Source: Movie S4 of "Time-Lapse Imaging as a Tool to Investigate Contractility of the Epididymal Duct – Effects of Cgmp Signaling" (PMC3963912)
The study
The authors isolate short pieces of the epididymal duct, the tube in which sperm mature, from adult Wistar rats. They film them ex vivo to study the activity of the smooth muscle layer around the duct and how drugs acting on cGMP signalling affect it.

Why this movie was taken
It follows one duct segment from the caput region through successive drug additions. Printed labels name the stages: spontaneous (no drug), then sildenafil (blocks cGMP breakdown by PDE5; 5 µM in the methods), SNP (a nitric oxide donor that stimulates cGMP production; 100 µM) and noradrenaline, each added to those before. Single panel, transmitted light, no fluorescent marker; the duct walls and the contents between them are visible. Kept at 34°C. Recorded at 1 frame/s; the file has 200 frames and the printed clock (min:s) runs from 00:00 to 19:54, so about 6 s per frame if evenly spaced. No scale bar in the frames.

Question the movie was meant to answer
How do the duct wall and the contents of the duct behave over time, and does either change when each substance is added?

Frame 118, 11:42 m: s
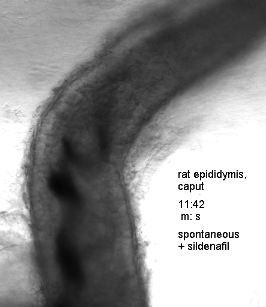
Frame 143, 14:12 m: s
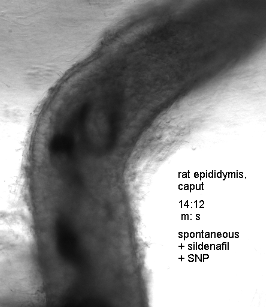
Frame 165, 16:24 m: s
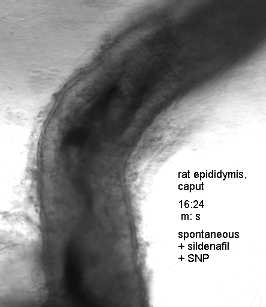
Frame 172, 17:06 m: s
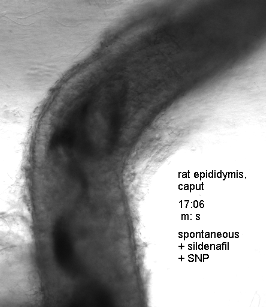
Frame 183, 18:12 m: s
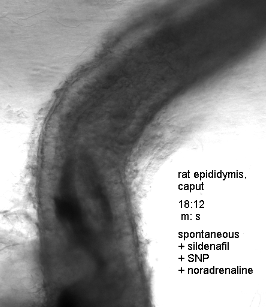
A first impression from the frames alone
The apparent rhythms of 24, 18 and 12 s may be aliased, so the apparent drug-related speeding could really be slowing. Seen: strong strokes repeat about every 24 s late in sildenafil, mostly 18 s in SNP and about 12 s with noradrenaline. All are multiples of the 6 s sampling step. Arithmetic: with true periods between 6 and 12 s, those appearances would match about 8, 9 and 12 s, a progressive slowing. With faster beats they would match about 4.8, 4.5 and 4 s, a speeding. Taken at face value they also speed up. A companion caput segment beats every 6-7 s, so folding is plausible. Folding from the 6-12 s range would also reverse the apparent order of events within a cycle. This matters because the clearest apparent effect, more frequent strokes with noradrenaline, has an undecided direction.

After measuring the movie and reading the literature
Noradrenaline speeding is real, not a sampling illusion
The movie shows one rat epididymal duct segment only every 6 seconds, but the paper's own finer-time plot of the same recording shows beats about 23, 17 and then 13 seconds apart, so in this segment beating became faster, not slower, once noradrenaline was added.

The epididymal duct moves sperm with rhythmic strokes. The finding asks whether rhythms of about 24 s (late sildenafil), 18 s (SNP) and 12 s (noradrenaline) are illusions of 6 s sampling, so that apparent speeding could be slowing.

Limits first. The raw 1 frame/s file, the finding's own test, is not available. In the noradrenaline stage the movie alone cannot confirm the finer plot: with a fair shuffled null the match is not significant (p 0.33 and 0.17), and only 5 of 7 movie peaks coincide with plotted strokes. The claim about noradrenaline therefore rests on counting strokes in the figure, read by eye and not blind.

The observation holds in rounded form: clock steps are 6 s and spectra peak at 21.8, 18.1 and 13.7 s. The worry was fair. Thinning a companion 1 frame/s movie to 6 s turns 6-8 s beats into false 37-83 s rhythms.

Figure 6 of the paper plots this same recording, captioned 1 frame/s. Its drug arrows agree with the movie labels within about 5 s. Enlarged, it shows single sharp strokes with long plateaus. Intervals average 22.8 s (9), 17.1 s (16) and 13.5 s (7). From 552 s on, none of 35 is under 12 s. All 7 noradrenaline intervals are below the SNP mean, though 3 of 16 SNP intervals overlap them. In the two stages where slow folding would have to act, the plotted strokes predict the movie wall movement (r 0.79, p 0.005; r 0.91, p 0.002); adding the proposed hidden beats cuts this to 0.38 and 0.45. Overall 32 of 34 movie peaks match a stroke at the best lag, 30 at zero lag, against a null 99th percentile of 22.

So the late periods are real, and this one segment beat faster after noradrenaline, as the authors state. That noradrenaline was the cause is not tested here; other segments in Figures 3B and 4B mostly, not always, rise too.

Before about 552 s, 15 intervals are under 12 s, so folding does affect the spontaneous and early sildenafil stages of the published file; stroke sizes there should not be read from it (inference).

One residue: intervals roughly double late under sildenafil although the text calls its effect barely discernible, and the two-minute scoring window would miss it. With one segment, no time control, and recovery rather than further slowing in SNP, drift is at least as likely.

Verdict: a sensible caution, but the aliasing reading is answered by the source figure. Low interest.

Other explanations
(1) True 8/9/12 s, a slowing: about 2%. Needs 2 of every 3 late-sildenafil beats and 1 of 2 SNP beats to be absent from a plot that resolves about 4 s; the movie fit roughly halves. It is not tested by the noradrenaline stage, where 12 s is unfolded (r 0.82 against 0.84).
(2) True 4.8/4.5/4 s: about 1%. Poor fit in all three stages, but the 4 s case lies close to the display limit of Fig. 6 (about 3.8 s), so the figure alone is weak there. It would in any case be a speeding.
(3) Fig. 6 was drawn from the 6 s file: about 2%. Stroke lines are roughly 2-3 s wide and neighbouring intervals vary in steps finer than 6 s.
(4) Clock wrong: unlikely; drug arrows at 351, 781, 1088 s against labels at 354, 786, 1092 s.
(5) Speeding real but due to time or bath addition: not excluded for this segment; Figs 3B and 4B show frequency rising with noradrenaline in most, not all, other segments.

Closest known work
PMC3963912 (source, opened) is the nearest: same recording at finer time, acceleration already reported. What is left as new is only the caution that the published file is thinned to 6 s, plus a possible late slowing under sildenafil (see novel case). PMC3765674 (conference abstract, opened): same group, video microscopy, Fourier analysis for seminiferous tubules; cGMP-raising drugs lower epididymal frequency; no sampling test. PMC3363242 (abstract, opened): organ bath, sildenafil lowers frequency. The aliasing search returned imaging-physics papers, none opened.

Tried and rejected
Measurements against or not helping my reading: (a) the first null was unfair, comparing best-of-many lags with a single-lag null; the fair null removes significance for noradrenaline (p 0.33, 0.17) and early sildenafil (0.41, 0.20); spontaneous is marginal (0.03). (b) Best lags differ by stage (0.5-3.5 s); at one common lag of 1 s, wall r is 0.58, 0.91, 0.60 and frame-difference r 0.74, 0.66, 0.27. (c) Peak hits fall from 32 of 34 to 23 of 34 at +1.5 s lag; in noradrenaline only 5 of 7 movie peaks and 5 of 8 figure strokes match within 3 s. (d) Adding 1.5 s reading error lowers best r to 0.67, 0.70, 0.71. (e) 15 of 78 intervals over the whole trace are under 12 s, all before 552 s, so spontaneous and early sildenafil beats do cross the Nyquist limit and fold. (f) Autocorrelation cannot decide: simulated 8-9 s beats with 5-10% jitter give 0.33-0.68. (g) A misplaced first wall section was redone; a stroke read twice was removed. Reading of strokes was not blind.

